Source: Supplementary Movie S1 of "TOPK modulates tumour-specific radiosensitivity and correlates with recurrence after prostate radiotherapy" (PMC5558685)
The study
The authors deplete the protein kinase TOPK with siRNA, or inhibit it with a drug, in human cancer and normal cell lines, and test how the cells respond to ionising radiation.

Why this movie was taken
It belongs to a set of four movies from the live-cell experiment in which individual cells were followed through interphase and mitosis. The cells are HCT116 (human colorectal cancer) stably expressing H2B-mCherry, a fluorescent histone that marks chromatin. They were transfected with non-targeting control siRNA or TOPK siRNA and, 72 h later, given 4 Gy. The available text does not say which siRNA this movie shows, and no label in the frames tells. Two panels show the same field: left, phase contrast; right, H2B-mCherry fluorescence in greyscale. In the experiment, images were taken every 30 min for 48 h after irradiation; no clock is printed, and the part covered by this file is not stated. Scale bar 50 µm.

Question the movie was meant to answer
What becomes of an individual cell and its chromatin during the recording, and when do any changes occur?

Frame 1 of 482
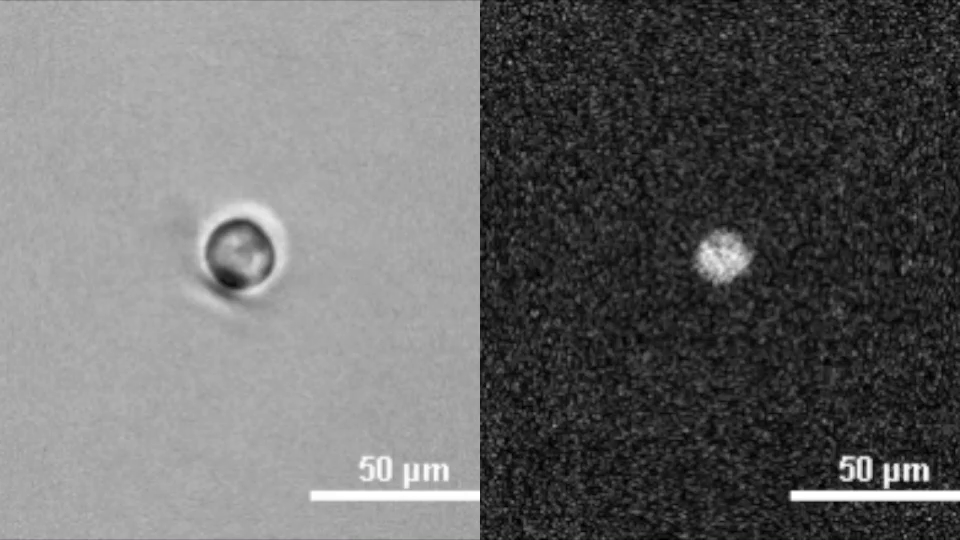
A single HCT116 colorectal cancer cell carries H2B-mCherry in its nucleosomes, so the fluorescence reports where its chromatin lies and how compact it is, while phase contrast shows the cell body. Normally such a cell spreads in interphase, replicates its DNA, then rounds up, condenses its chromosomes, aligns them and divides. A 4 Gy dose makes double-strand breaks. ATM/ATR and Chk1/Chk2 signalling then holds cells back, mainly in G2, and HCT116 has wild-type p53, which can prolong the arrest through p21. Cells entering mitosis with unrepaired breaks may missegregate chromosomes, form micronuclei or die. The experiment asks whether losing TOPK, a kinase active in mitosis, changes that course; which siRNA this cell received is unknown.

The cell now is isolated and rounded, about 20 µm across, with a phase-bright halo and no visible spread lamella. Its chromatin forms one roughly round, mottled mass about 17 µm wide, filling much of the cell, with no metaphase plate, separated sets or scattered fragments. This fits an intact interphase nucleus in a poorly spread cell better than mitosis, although the noisy signal cannot exclude prophase or early prometaphase. Rounding alone does not indicate death; whether the cell spreads, divides or fragments will decide.

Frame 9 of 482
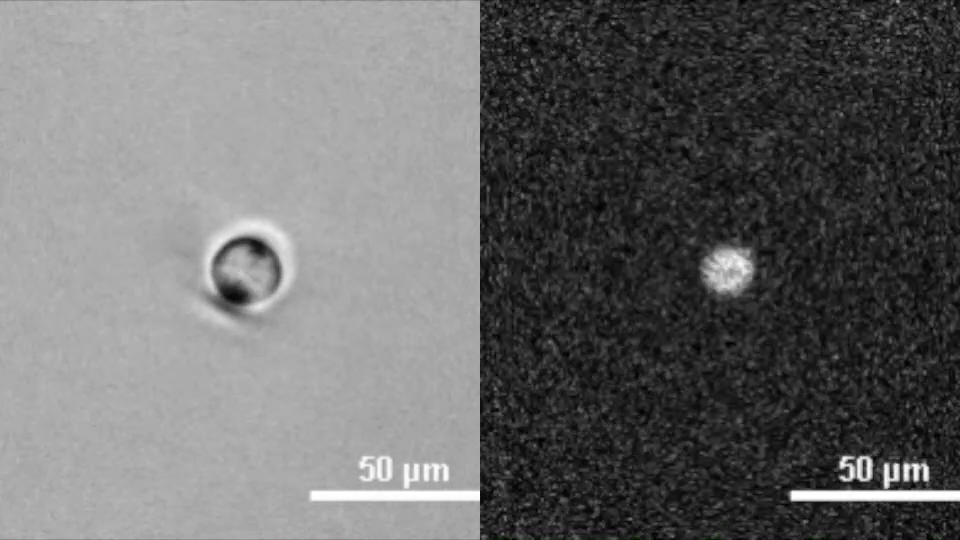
The cell has stayed whole and rounded, and its chromatin has not moved into a new stage. H2B-mCherry still marks a single compact, mottled mass. Its outline shifts from roughly round to slightly elongated and back, so its marginally smaller size now is not evidence of condensation. No plate, separated chromosome sets or fragments have appeared.

Within the pale region that matches the chromatin in phase contrast, a round, darker spot comes into view partway through the interval. It is probably a nucleolus. Nucleoli disassemble when mammalian cells enter mitosis (PMC3347620), so this favours an interphase nucleus, although the spot is not labelled. A second dark patch also appears near the cell edge opposite the first. It may be organelle-rich cytoplasm pushed around a large nucleus, or the weakly attached cell may have rotated. The cell has also shifted a few micrometres, without extending a lamella to crawl, although drift could contribute.

Only a few distinct images make up this interval. Persistence without alignment also fits interphase, but does not show that a DNA-damage checkpoint is holding the cell.

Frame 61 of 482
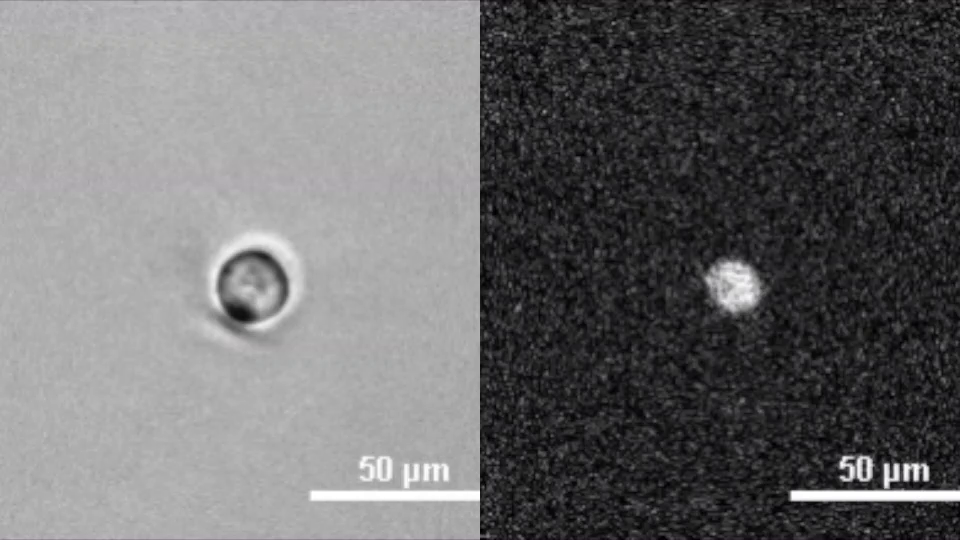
The cell remains in interphase-like condition: alive-looking, rounded and unspread, with its chromatin still in a single mottled mass about 16 µm across. The H2B-mCherry outline turns squarish, oval and round again without trend, so the chromatin is neither condensing steadily nor breaking up. Its total signal, however, creeps up by about 15% while the background holds steady. New labelled histone is probably being made and loaded, as in DNA replication or continued growth, although focus could contribute. The cell has made no metaphase plate, and neither blebs nor shrinks as an apoptotic cell would.

Nucleolus-like dark spots keep showing inside the pale nuclear region, which a mitotic cell would have lost. The second dark edge patch was transient, so it was not a stable organelle pocket. The first stays on the same side; rounded cells in the companion movies share such a one-sided patch with their neighbours, so it is probably mostly shading from the optics and says little about whether the cell rotates.

If the file spans the full 48 h evenly, this interval is about 5 h. An unperturbed prometaphase usually lasts well under an hour, so interphase is now better supported. A checkpoint delay after 4 Gy would fit, but so would ordinary interphase; poor adhesion probably explains the rounding.

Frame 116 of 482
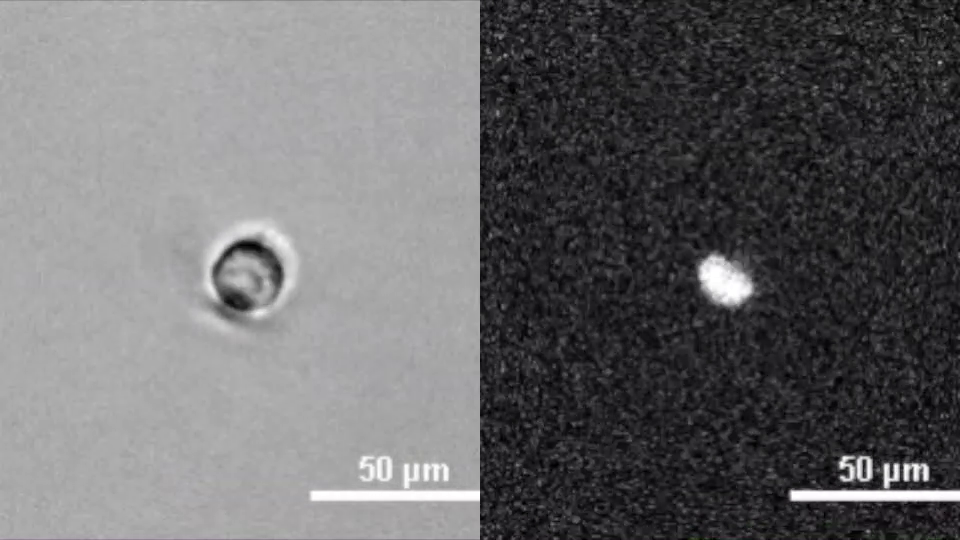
The cell stays rounded and nearly unchanged in size, but its nucleus changes shape reversibly. H2B-mCherry narrows to a brighter oval around frames 79–84, returns to a mottled, roughly round mass for several images, then narrows again to about 18 by 12 µm. Because this reverses, it is not steady condensation. During the first narrowing the chromatin sits against one side of the cell, and phase contrast shows a pale nucleus there with a nucleolus-like spot inside it. A soft or lens-shaped interphase nucleus being pushed, squeezed or turned therefore explains the switching best. In a companion movie, a rounded cell that does not divide switches between about 13 by 13 and 14 by 9.5 µm in the same way.

The total chromatin signal keeps rising, to about 1.4 times its starting value, which again suggests histone accumulation in a living, non-dividing cell. The oval is too broad and too reversible for a normal metaphase plate, which in the companion movies is followed by separation within a few images. A prolonged mitosis with gathered chromosomes is less likely but not excluded.

Near the end the upper surface of the cell briefly looks bumpy, possibly small blebs. Neither anaphase nor fragmentation occurs. If the file spans 48 h evenly, the cell has been round for about 11 h.

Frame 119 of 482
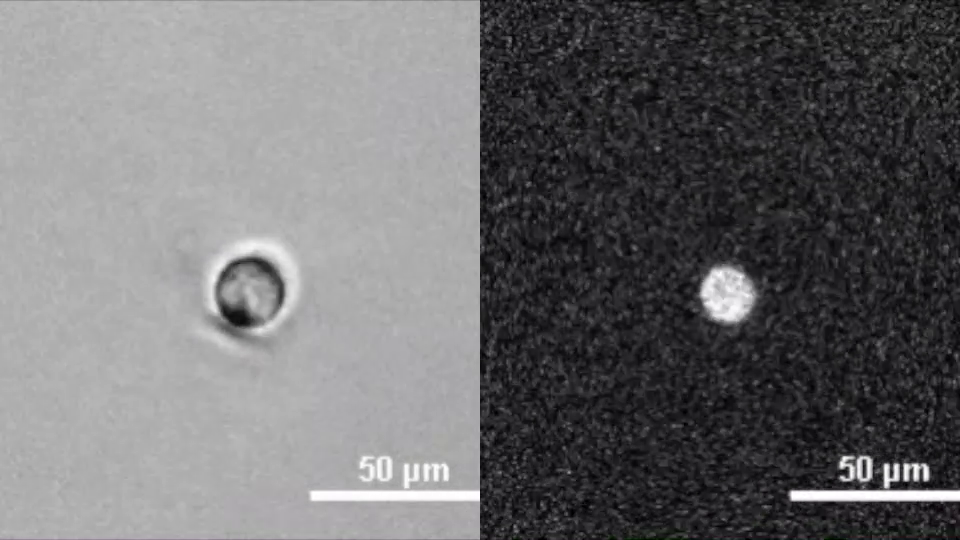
The cell's chromatin has switched back from a narrow oval to a broad, nearly circular mass about 16–17 µm across, within a single step between recorded images. The reversal confirms that the oval was neither a stage of steady condensation nor the start of anaphase.

A soft, intact nucleus rounding up, or a lens-shaped one turning to face the viewer, would look broader and more mottled, as H2B-mCherry does here. A thick chromosome disc that tilts could do so too, but the smooth, sharply bounded outline and the pale nuclear region it fills in phase contrast favour an enveloped interphase nucleus, without showing the envelope itself. The cell's dark edge patch stays on the same side, but as it is probably optical shading it cannot tell whether the whole cell turned.

The cell remains round and whole, with the bumpy surface gone, and has shifted about 4 µm without a lamella, so drift or loose attachment is likelier than crawling. Interphase remains the better reading, with delayed mitosis possible.

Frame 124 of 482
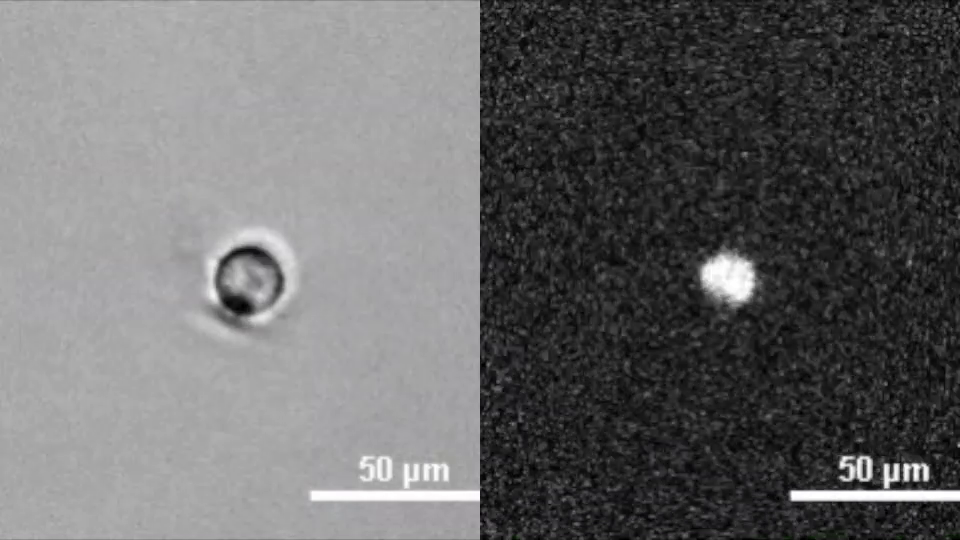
The cell's chromatin remains a single mass but loses its crisp, circular edge over two image steps. H2B-mCherry first becomes slightly rough-edged, then brighter, more uniform and irregular, about 17 by 15 µm, with one side flattened. This resembles the earlier shift toward the brighter oval, so it is probably another partial turn or reshaping of the same nucleus rather than new condensation. A soft nucleus deforming, or slight defocus, could give such a margin; chromosomes jostling in a rounded mitotic cell could too.

Phase contrast still shows a pale nuclear region with a darker, nucleolus-like spot, which keeps interphase the likelier state although the smooth outline did not last. The total H2B-mCherry signal is now about one and a half times that at the start, as if histone has kept accumulating. The cell body stays round at about 20 µm, with no blebbing, furrow or spreading. The chromatin has formed no plate, separated sets or fragments, so delayed mitosis has no positive support here.

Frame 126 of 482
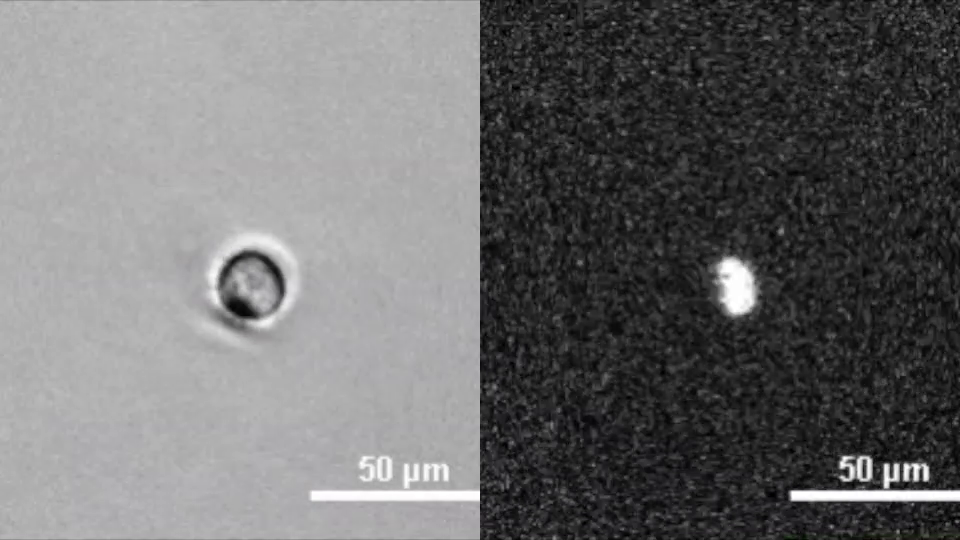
The cell's chromatin has again changed abruptly from a broad mass to a compact oval, in one recorded step after showing no change. H2B-mCherry now covers about 18 by 11–12 µm, close to the earlier oval, and looks brighter and more uniform. The chromatin drew in mainly from one flank, which is now notched and ragged, while the opposite flank barely moved. The cell body stayed round.

Repeated switching between these two forms resembles a thick plate tipping edge-on, and the ragged flank could be poorly aligned chromosomes. Yet phase contrast shows a pale nuclear region, still holding a round nucleolus-like spot, that fits the chromatin outline. A lobed or flattened interphase nucleus, indented by cytoplasm on one side, therefore remains the better explanation, as brightness near saturation hides the texture that could separate them further. The chromatin is still one mass, with neither anaphase nor apoptotic fragmentation.

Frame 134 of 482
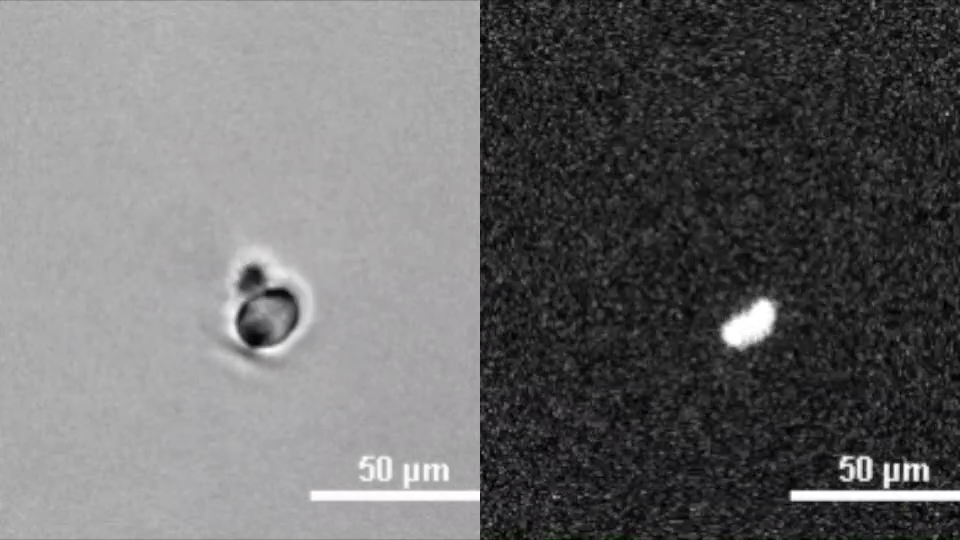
The cell stops behaving like a stable interphase cell and its surface changes abruptly, which may be the onset of death. Over three image steps the single H2B-mCherry mass swings through roughly a right angle, then partly back. Its length stays about 17–19 µm while its narrow axis is about 11–12 µm. A nucleolus-like spot still lies within the chromatin outline in the first two of these images, so a deformed nucleus turning, perhaps with the whole loose cell, fits better than a rotating metaphase plate, though mitosis is not excluded.

The cell's upper edge first turns bumpy, as if studded with small blebs. At the last step the cell gains a dark, rounded body about 8 µm wide, with no detectable H2B signal, while the main cell loses about a fifth of its projected area, becomes oval and shifts about 10 µm. The body is probably a large bleb or shed cytoplasm, though debris or another small cell could have landed there. Shrinkage with blebbing is typical of early apoptosis in other cells (PMC2647147), but neither alone proves it. It is not normal division, because the chromatin remains in one piece.

A new image arrives about every 2.5 frames, 193 in all. That means 15 min per image if the file spans 48 h, or 96 h in all at 30 min per image, so times in hours stay uncertain.

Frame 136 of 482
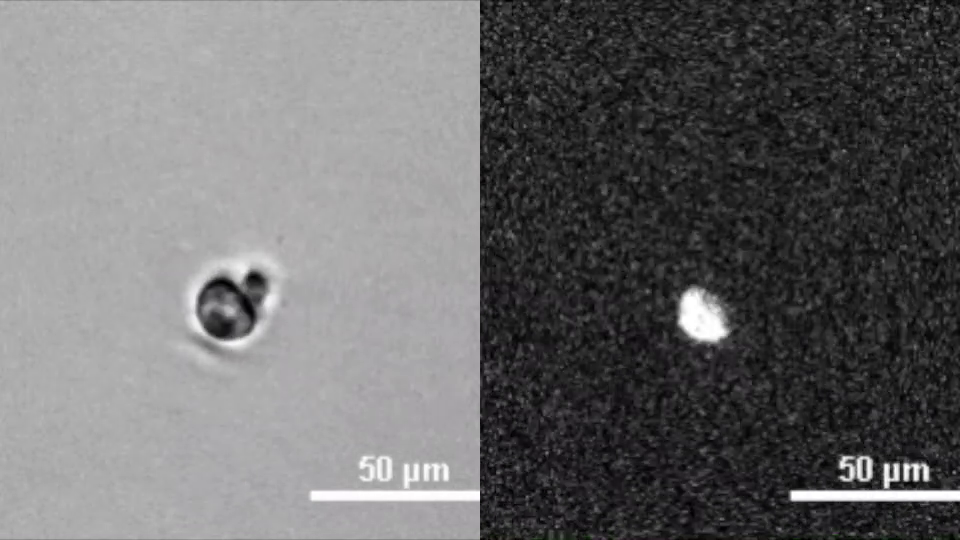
The cell and its small satellite body appear to have swung round together in a single image step, which suggests they are physically joined. The main cell moves about 12 µm while the body hardly moves in the field, yet the two remain in contact, and the body's bearing from the cell changes by about 70°. This makes a bleb or a tethered piece of cytoplasm likelier than debris that landed by chance, although a sticky neighbouring fragment could do the same. The body still has no detectable H2B-mCherry.

The chromatin's long axis turns by roughly a right angle, so much of this turn probably comes from the whole cell rolling. The single mass also broadens from about 11 to 13 µm, with a hazy flank facing the body, as an uneven or lobed nucleus would if it tilted. The cell interior has become darker and coarser and a nucleolus can no longer be picked out, which fits cytoplasm becoming denser in a stressed or dying cell but could also follow from the roll. The cell has regained a rounder outline, with neither anaphase nor chromatin fragmentation, so death is suspected, not shown.

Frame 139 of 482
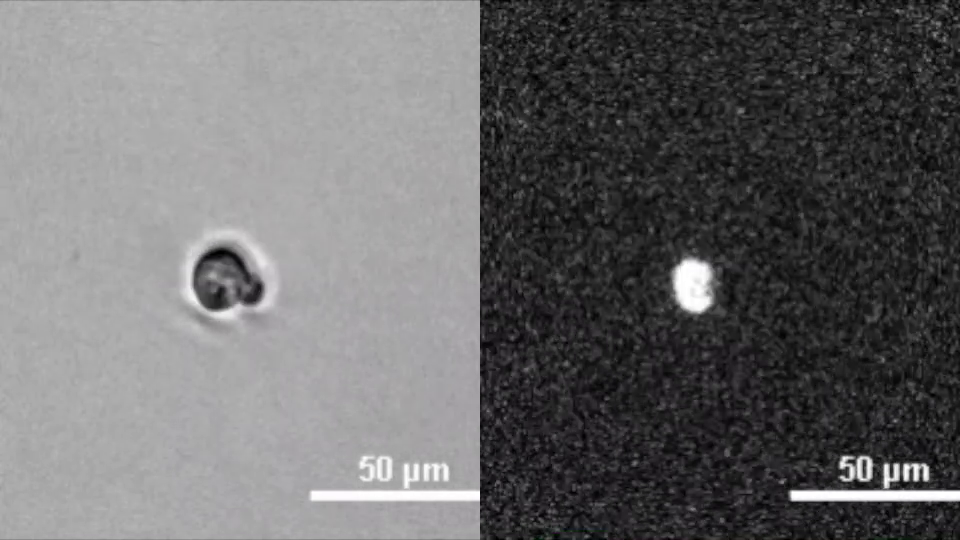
The cell and its small satellite body swing together again, in one image step after showing no change, and this strengthens the case that they are joined. The main cell moves about 9 µm while the body moves only a little, so the body may be stuck to the dish as a pivot for a loosely attached cell. The body now sits closer, its border partly merging with the cell's, as a bleb or tethered cytoplasm would look, though overlap could mimic this.

The body's bearing turns by roughly 55–60° and the chromatin's long axis by about 30° in the same direction, while the weaker H2B-mCherry flank, now notched, still faces the body. Whole-cell rolling therefore explains much of this turn. The chromatin remains one mass, about 17 by 12 µm, bright and without a thin plate, and it now fills most of a smaller, darker cell body, so a nucleus left with little surrounding cytoplasm is likelier than a mitotic plate. Neither anaphase nor chromatin fragmentation has occurred. One bleb-like body alone does not show apoptosis, although together with the reduced, darkened body it raises that possibility.

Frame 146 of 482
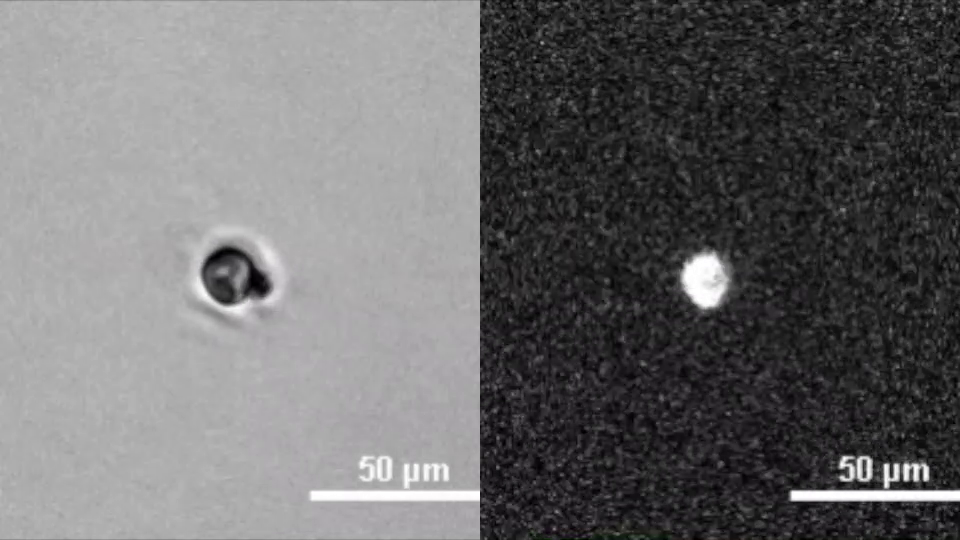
The cell stays joined to its satellite body and remains compacted, while its chromatin reshapes or tilts rather than entering anaphase. Over three image steps, the single H2B-mCherry mass first leans slightly, then loses the notch facing the body and tapers at one end, and finally broadens to about 17 by 14 µm. The notch was therefore not a lasting split between chromatin masses. A lobed nucleus deforming or tilting would do this.

Cell and body now shift together by only about 3–4 µm, without the earlier large swings. The body has become darker and joins the cell by a broader, less distinct border, which supports a bleb or attached cytoplasm, although overlap or focus could contribute. The main cell also continues to darken and is now about a fifth smaller in projected area than it was before the satellite appeared. This shrinkage has lasted through several images and positions, so it is probably a real loss of volume, as in the early shrinkage of apoptosis (PMC2647147). Dying in interphase is therefore the best reading, but without widespread blebbing or chromatin fragmentation, apoptosis is not shown.

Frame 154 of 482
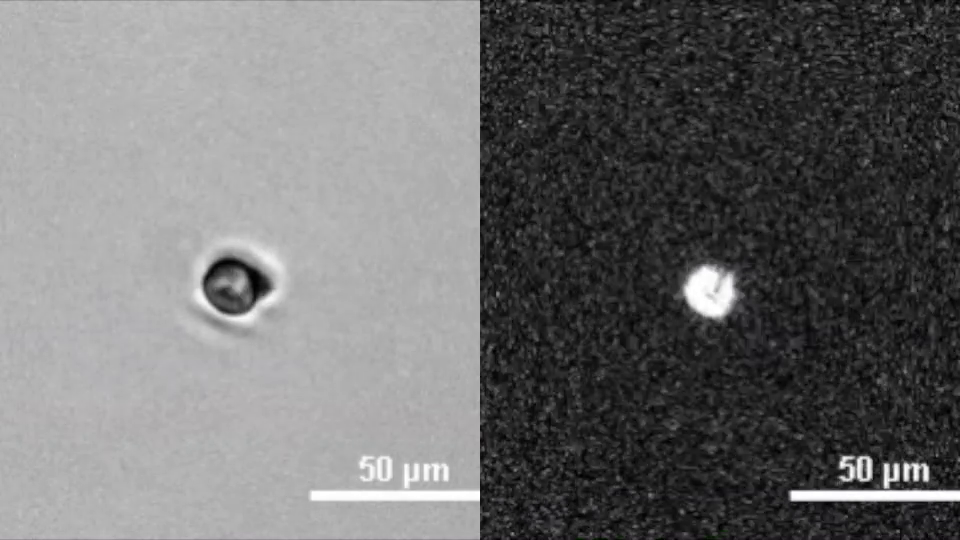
The cell stays small and dark while its chromatin opens into a broader form without dividing. Over three image steps, the H2B-mCherry mass rounds from about 17 by 14 µm to about 16 by 15.5 µm. Small dark gaps appear off-centre and finally give way to a narrow cleft running inward from the margin toward the middle. A folded or lobed nucleus could make such a cleft, and nucleoli or uneven packing of chromatin in a stressed nucleus the gaps. An incomplete prometaphase ring seen along the spindle axis could look similar, but nothing else here points to a spindle. An earlier notch closed again, so this cleft is not yet evidence of separation.

The satellite body hardly moves while the cell shifts about 3 µm, again like a pivot. It now tapers broadly into the cell outline, which fits an attached bleb partly drawn back in, although overlap could mimic this. The cell shows no furrow, further clear shrinkage or chromatin fragmentation.

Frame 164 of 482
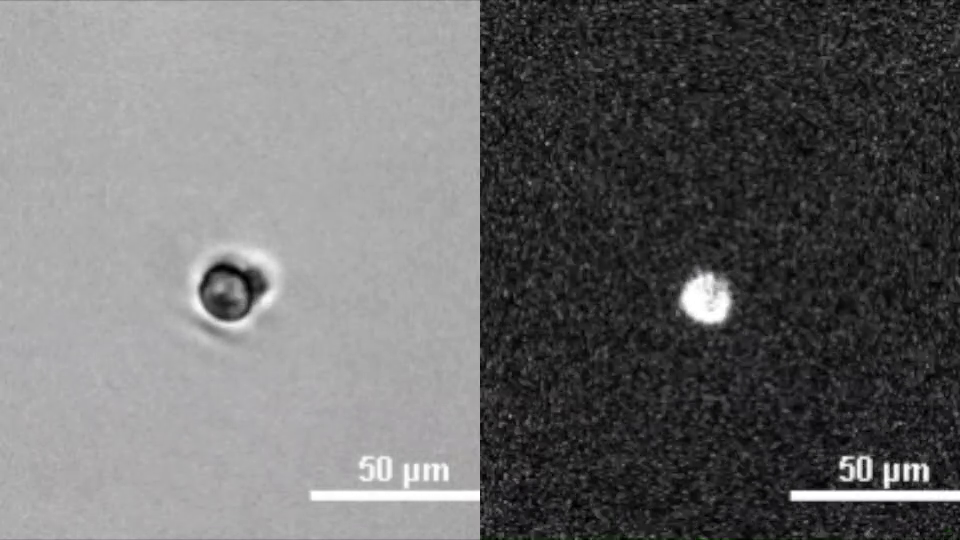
The cell holds its chromatin as one broad mass and makes no progress toward division. The cleft seen in the last note closed within one image step, so it was not the start of separation, and it lends little weight to a chromosome ring. H2B-mCherry stays about 15–16 µm across over four image steps. Its weaker, mottled zone shifts between the flank facing the satellite body and a place nearer the centre, but keeps to that side. A lobed nucleus with one thinner, less chromatin-rich side, tilting a little, would do this; loosely packed chromosomes in a delayed prometaphase could too, but are less well supported.

The satellite body again looks like a distinct, rounded lobe with an indentation where it meets the cell, so the suggestion that it was being drawn back in is not supported. The cell drifts only 2–3 µm and keeps its reduced size and dark body without recovering, which fits lasting damage. Nothing here adds chromatin fragmentation or widespread blebbing, so apoptosis is still not shown.

